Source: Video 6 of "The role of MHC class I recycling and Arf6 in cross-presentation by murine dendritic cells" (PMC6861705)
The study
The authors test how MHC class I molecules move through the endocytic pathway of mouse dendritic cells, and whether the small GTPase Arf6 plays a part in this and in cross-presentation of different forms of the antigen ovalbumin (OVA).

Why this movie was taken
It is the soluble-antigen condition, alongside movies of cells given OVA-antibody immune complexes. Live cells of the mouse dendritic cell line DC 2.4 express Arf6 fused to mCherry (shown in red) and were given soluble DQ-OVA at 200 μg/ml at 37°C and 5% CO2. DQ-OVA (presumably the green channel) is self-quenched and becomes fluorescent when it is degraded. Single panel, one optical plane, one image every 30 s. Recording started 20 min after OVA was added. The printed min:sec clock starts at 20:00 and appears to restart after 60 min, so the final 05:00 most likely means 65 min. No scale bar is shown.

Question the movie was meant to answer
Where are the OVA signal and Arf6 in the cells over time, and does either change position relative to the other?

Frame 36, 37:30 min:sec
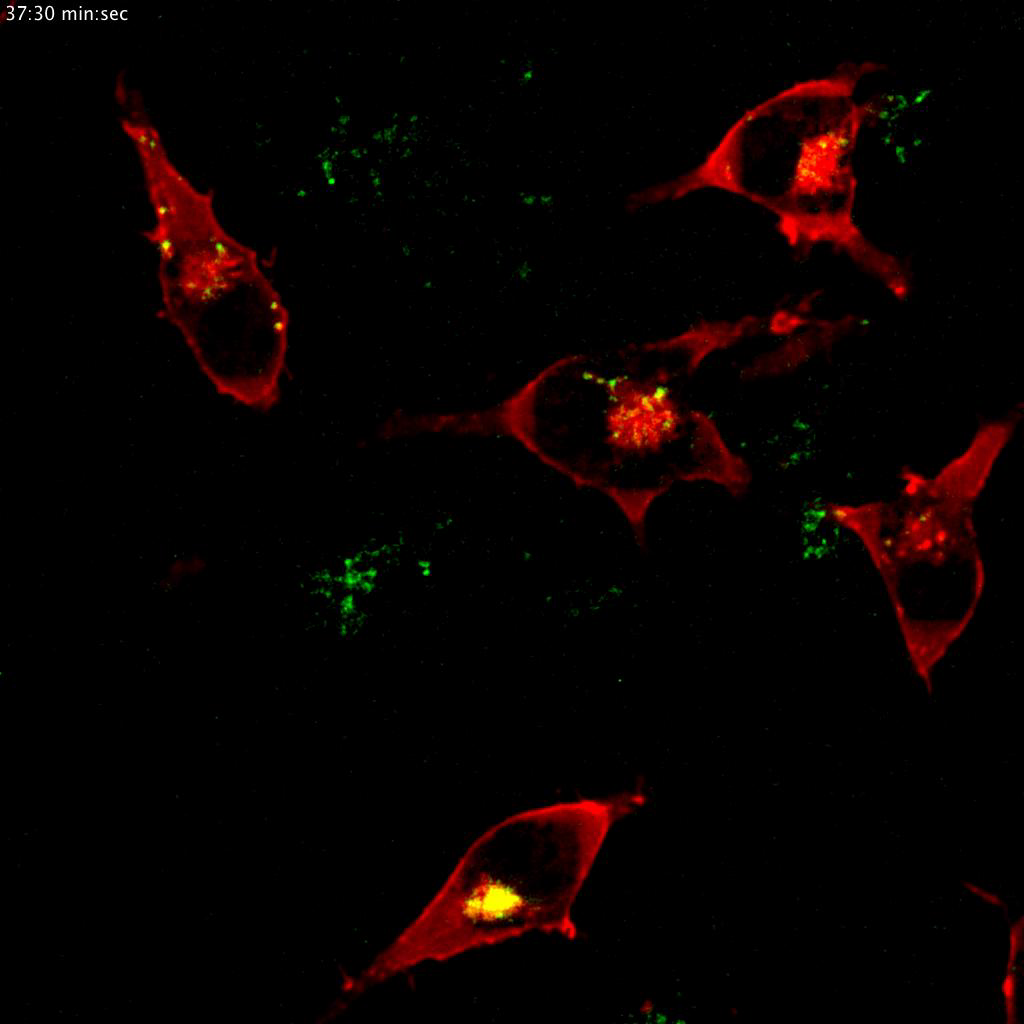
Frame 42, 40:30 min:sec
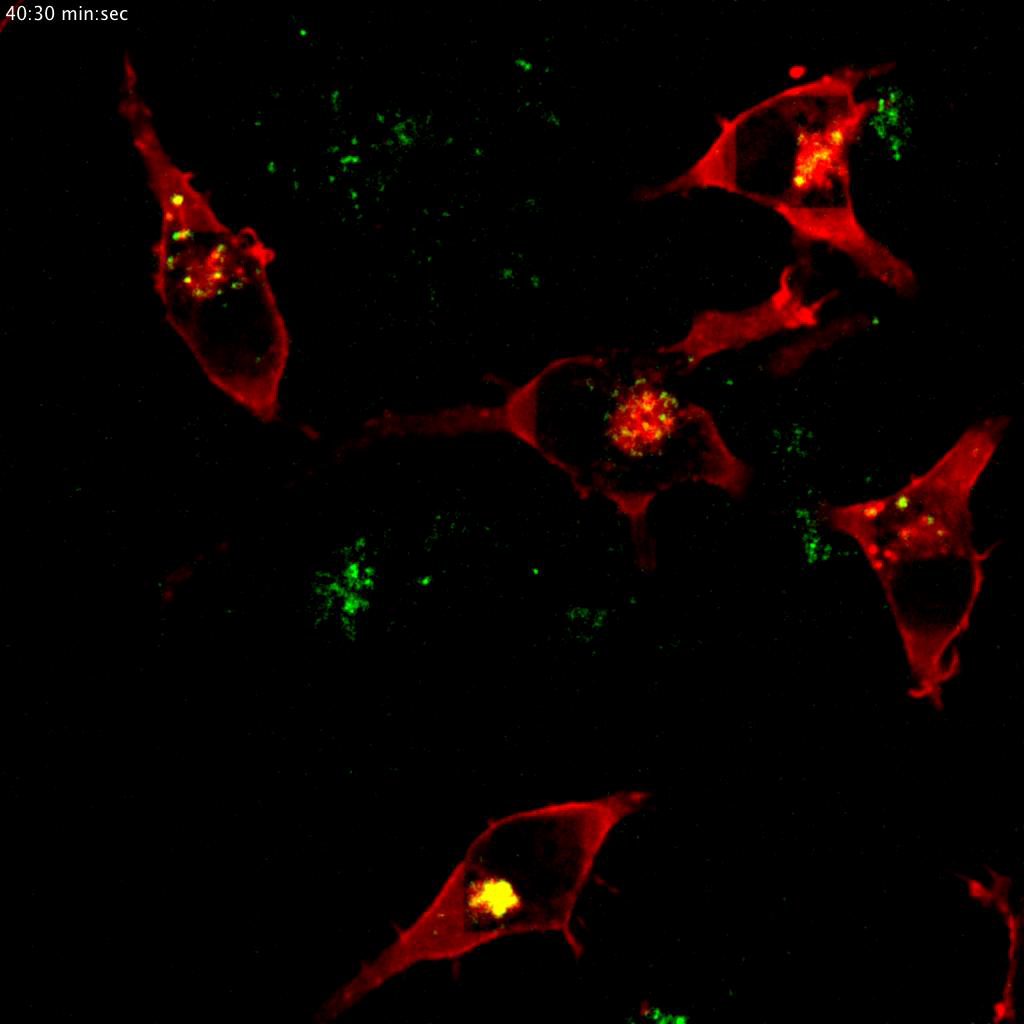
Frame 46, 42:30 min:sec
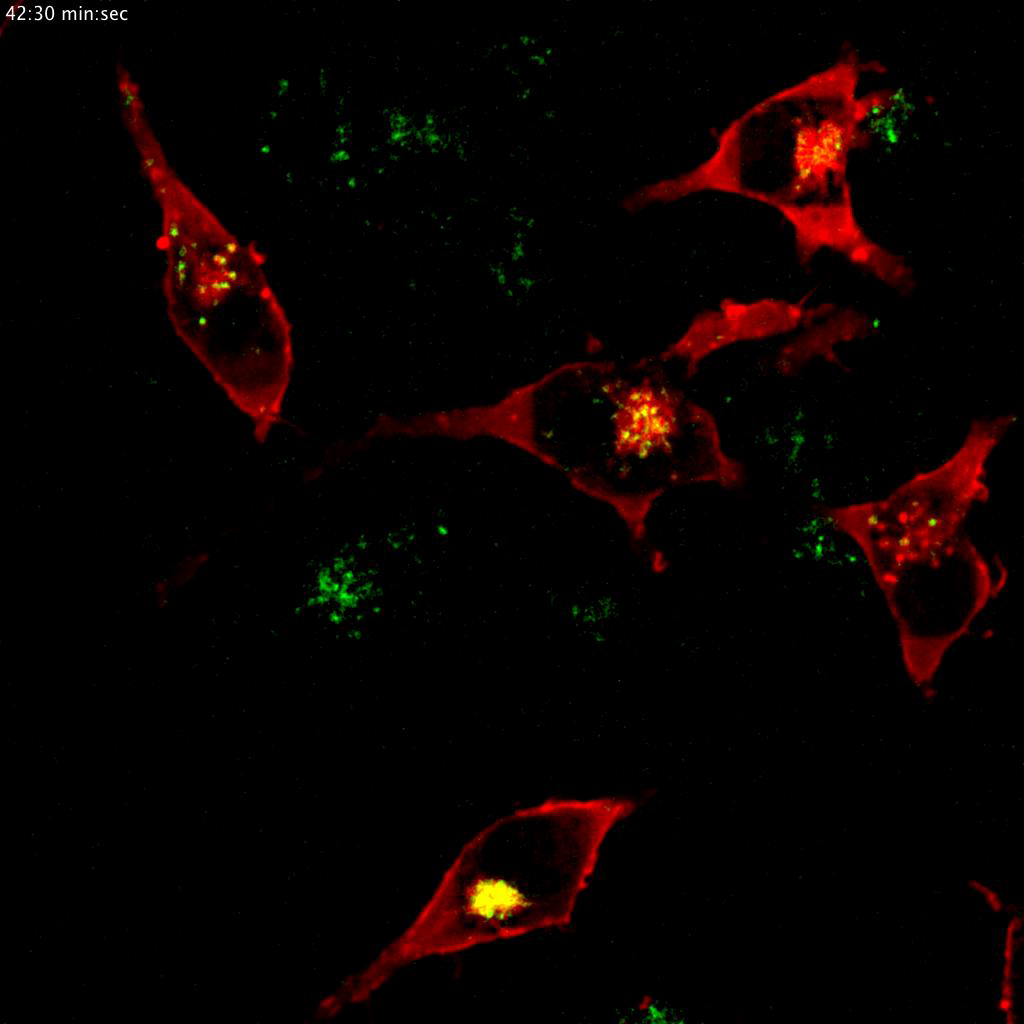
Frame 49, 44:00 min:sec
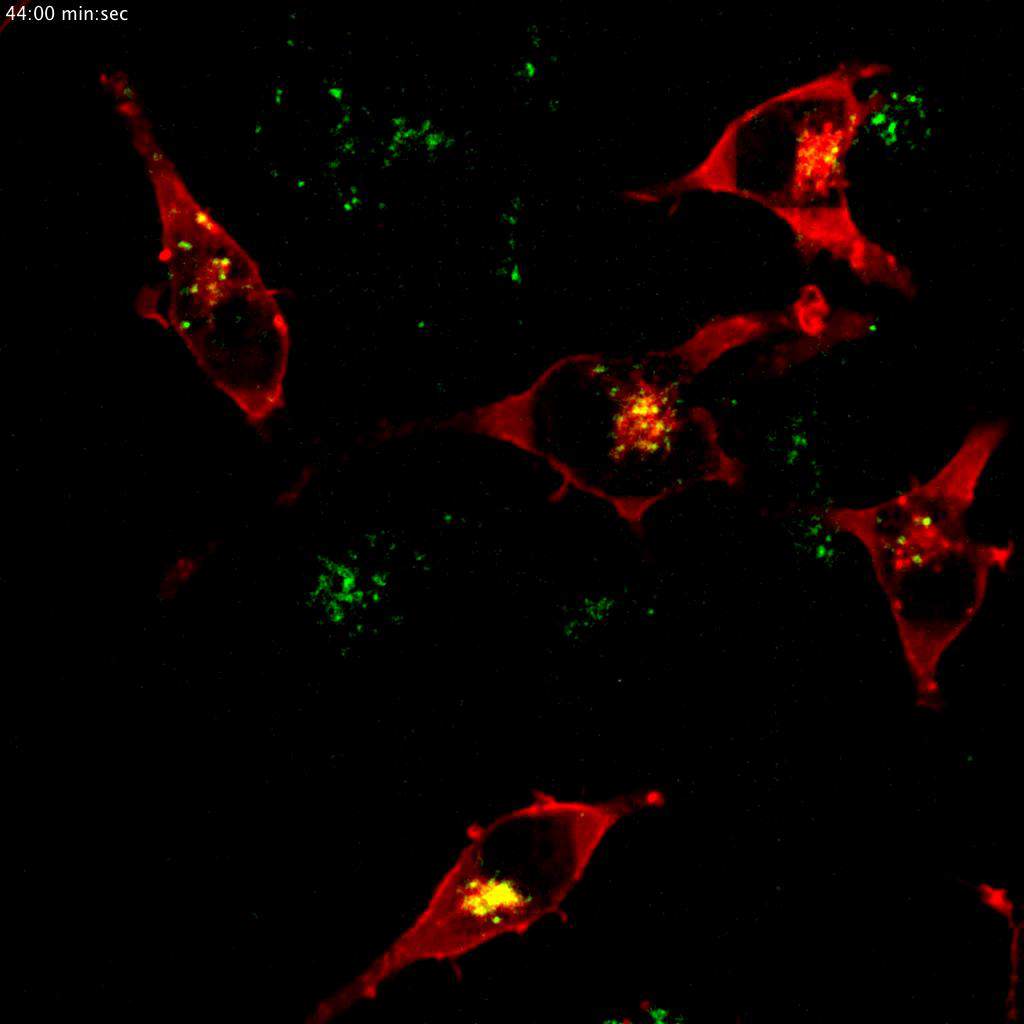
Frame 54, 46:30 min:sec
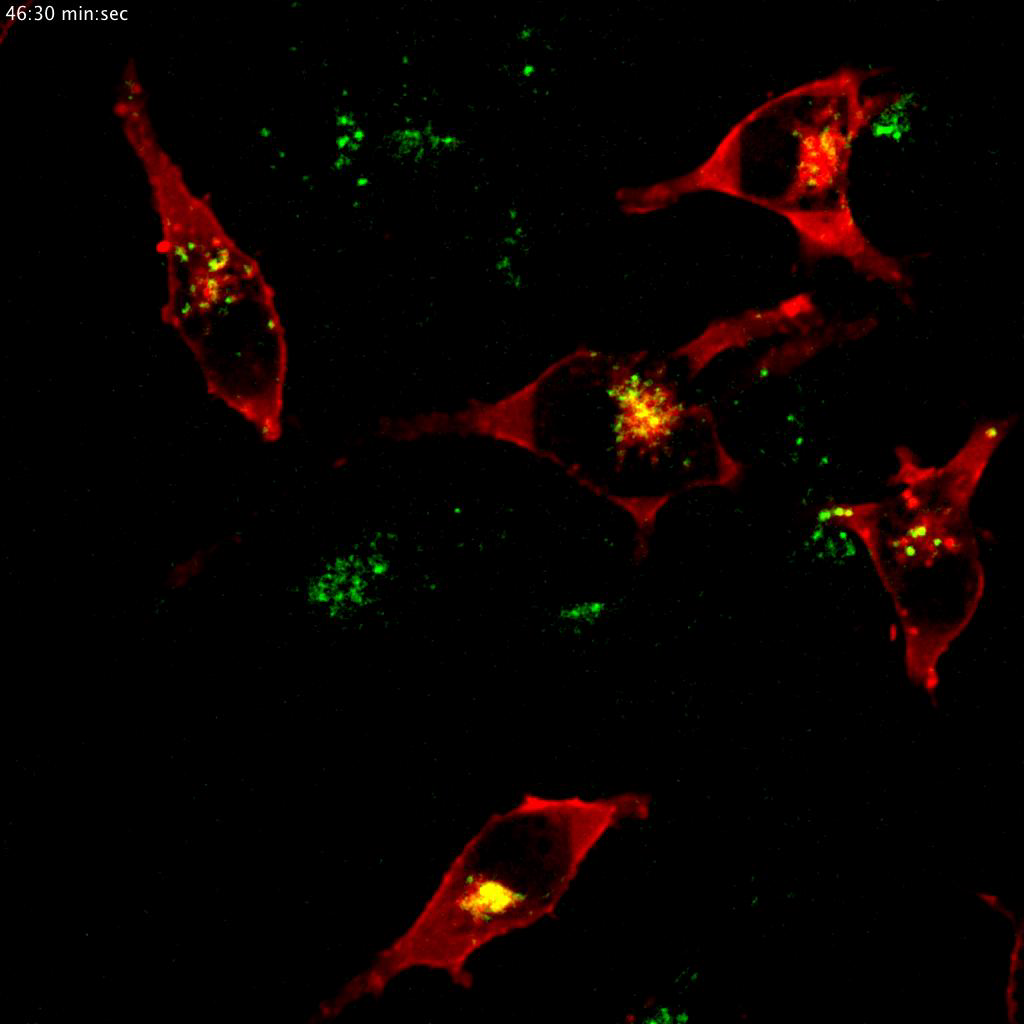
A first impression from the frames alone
OVA-degrading vesicles seem to keep some Arf6 when they leave the central compartment, and fine-scale overlap tightens with time. Seen: chain beads and many satellite puncta carry a weak Arf6 spot, dimmer than the cluster but brighter than the Arf6 channel on OVA in non-expressing neighbours. My earlier measurements gave local OVA-Arf6 peak correlation rising from about 0.4 to 0.65-0.75 in the central and lowest cells, lost when one signal was displaced. Established: Arf6 is mainly linked to the surface and to recycling of clathrin-independent cargo, while DQ-OVA lights up only where proteolysis occurs. Inference: a proteolytically active endosome carrying Arf6 would be a candidate meeting point for soluble antigen and recycling membrane, or Arf6 may be recruited as the endosome matures. Alternatives are Arf6-mCherry itself being degraded in the same lysosomes (mCherry resists acid proteolysis), overexpression, or saturation raising the late correlation.

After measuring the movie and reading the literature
Arf6 marks many OVA-degrading vesicles; exit not shown
In one movie of mouse dendritic cells, roughly a third to a half of the spots where the antigen ovalbumin is being broken down coincide with tagged Arf6, and in three of five cells more Arf6 spots come to contain antigen with time, but vesicles leaving the cell centre with Arf6 could not be shown.

The tests that would settle this claim cannot be run here: an mCherry-only control, a LAMP1 or Rab11 marker in the live cells, and imaging fast enough to follow single vesicles. The test that could be run on departure came out against it.

DQ-OVA lights up where it is being digested, so green spots are taken as working degradative vesicles. The first reader proposed that such vesicles keep Arf6 as they leave the central Arf6 compartment, and that the overlap tightens with time.

Arf6 is present on many of these spots. Video compression paints about 16 grey levels of false red on green spots, seen in neighbouring cells without Arf6. With this allowed for, neighbours have no excess, whereas OVA spots outside the central cluster of the central cell have two to four times the Arf6 contrast of displaced spots; 39-55% of detections exceed the null's 95th percentile. About a fifth to a quarter show little or none. Three of four chain beads at 37:30 and the side spot at 62:00 are positive; bright satellites in the next two frames are not.

Tightening is clear in two of five cells without saturated pixels (central and right), small in two, and in the lowest cell is produced by saturation. As to why, the share of Arf6 spots containing OVA rises in three of five cells even after late frames are dimmed to early brightness. It does not in the top-right cell, and in the lowest cell only because fewer Arf6 spots are counted. Arf6 on OVA spots of matched brightness falls in the central cell, is unchanged in three, and rises in the right cell. So antigen filling of Arf6-bearing structures fits most of the data, but recruitment in some cells remains possible. In all five cells the two patterns match within a frame and much less 30 s later, so the labels are positionally linked.

Leaving is not shown. Spots can barely be followed at 30 s, and short chains lean inward (34 inward, 12 outward; 8 of 1110 central chains end outside), as the authors describe.

The source paper anticipates much of this: Arf6 overlaps LAMP-1 in small perinuclear vesicles, and DQ-OVA merges with Arf6 over an hour. It does not score single spots or plot overlap over time. Video 7, called independent in the review file, is a crop of this movie, so there is no second soluble-OVA recording.

Whether the red is Arf6 on the membrane or overexpressed tag trapped in lysosomes is undecided; mCherry release is documented for another fusion. This is a modest refinement from one movie.

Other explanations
(1) Arf6-mCherry or free mCherry trapped in lysosomes. For: mCherry was released from a lysosomal NPC2 fusion, and overlap is with digesting vesicles. Against: nothing in the movie. The deciding control (mCherry alone) does not exist here. About 40% as the source of much of the red; compatible with filling.
(2) Arf6 recruited as endosomes mature. For: right cell gains Arf6 at matched OVA brightness; left and lowest gain slightly in share. Against: central falls, three cells unchanged. About 15%, as a partial contribution in some cells.
(3) Arf6-carrying vesicles exiting. For: satellites with Arf6 exist. Against: chains lean inward, 8 of 1110 end outside. Tracking is too weak to exclude it. About 10%.
(4) Colour leak or bleed-through as the whole effect: neighbours and re-encoding refute it; green on red-only areas 0.2-2.1. It does make single dim 'weak red' spots unreliable. About 3%.
(5) Saturation: accounts for the correlation rise in the lowest cell only.
(6) DQ-OVA simply brightening past detection: accounts for the trend in top-right, and about half of it in the right cell, not central.
(7) Separate adjacent vesicles below resolution: not excluded; same-frame agreement shows linked position only. About 20% for a large share.

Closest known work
Nearest, opened: PMC6861705 (the source): same cells, Arf6 in LAMP-1 vesicles and DQ-OVA reaching the Arf6 compartment; what is left as new is only the per-spot and over-time measurement in one movie. Opened, passages: PMC4501290, Arf6 needed for macropinocytic delivery of APP to lysosomes (functional, neuronal, no antigen). PMC2664925, active ARF6 lets cholesterol leave Lamp1 compartments (functional, no antigen). PMC6330327, review placing Arf6 in clathrin-independent entry and recycling tubules. PMC3931630, mCherry released from a lysosomal fusion, the basis of rival 1. Not opened, abstracts only: PMC4931008 (Arf6 and retromer/NPC2), PMC13102219 (overexpression distorts Rab11/LAMP1 compartments).

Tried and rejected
First crops were placed too low because of sheet headers (cell boxes in a check, cluster mask); those cell, distance and time results were discarded and redone in checks. Neighbour-leak results do not use that mask. Raw red on puncta rejected as evidence because of leak. 'Filling in all five cells' was my earlier reading of; dimming and spot counts narrowed it to three. 'Falling Arf6 per OVA spot' holds for the central cell only. Video 7 rejected as a replicate. Noise explanation of the central correlation rise tested and rejected. A check failed with a script error and was rerun as a check.

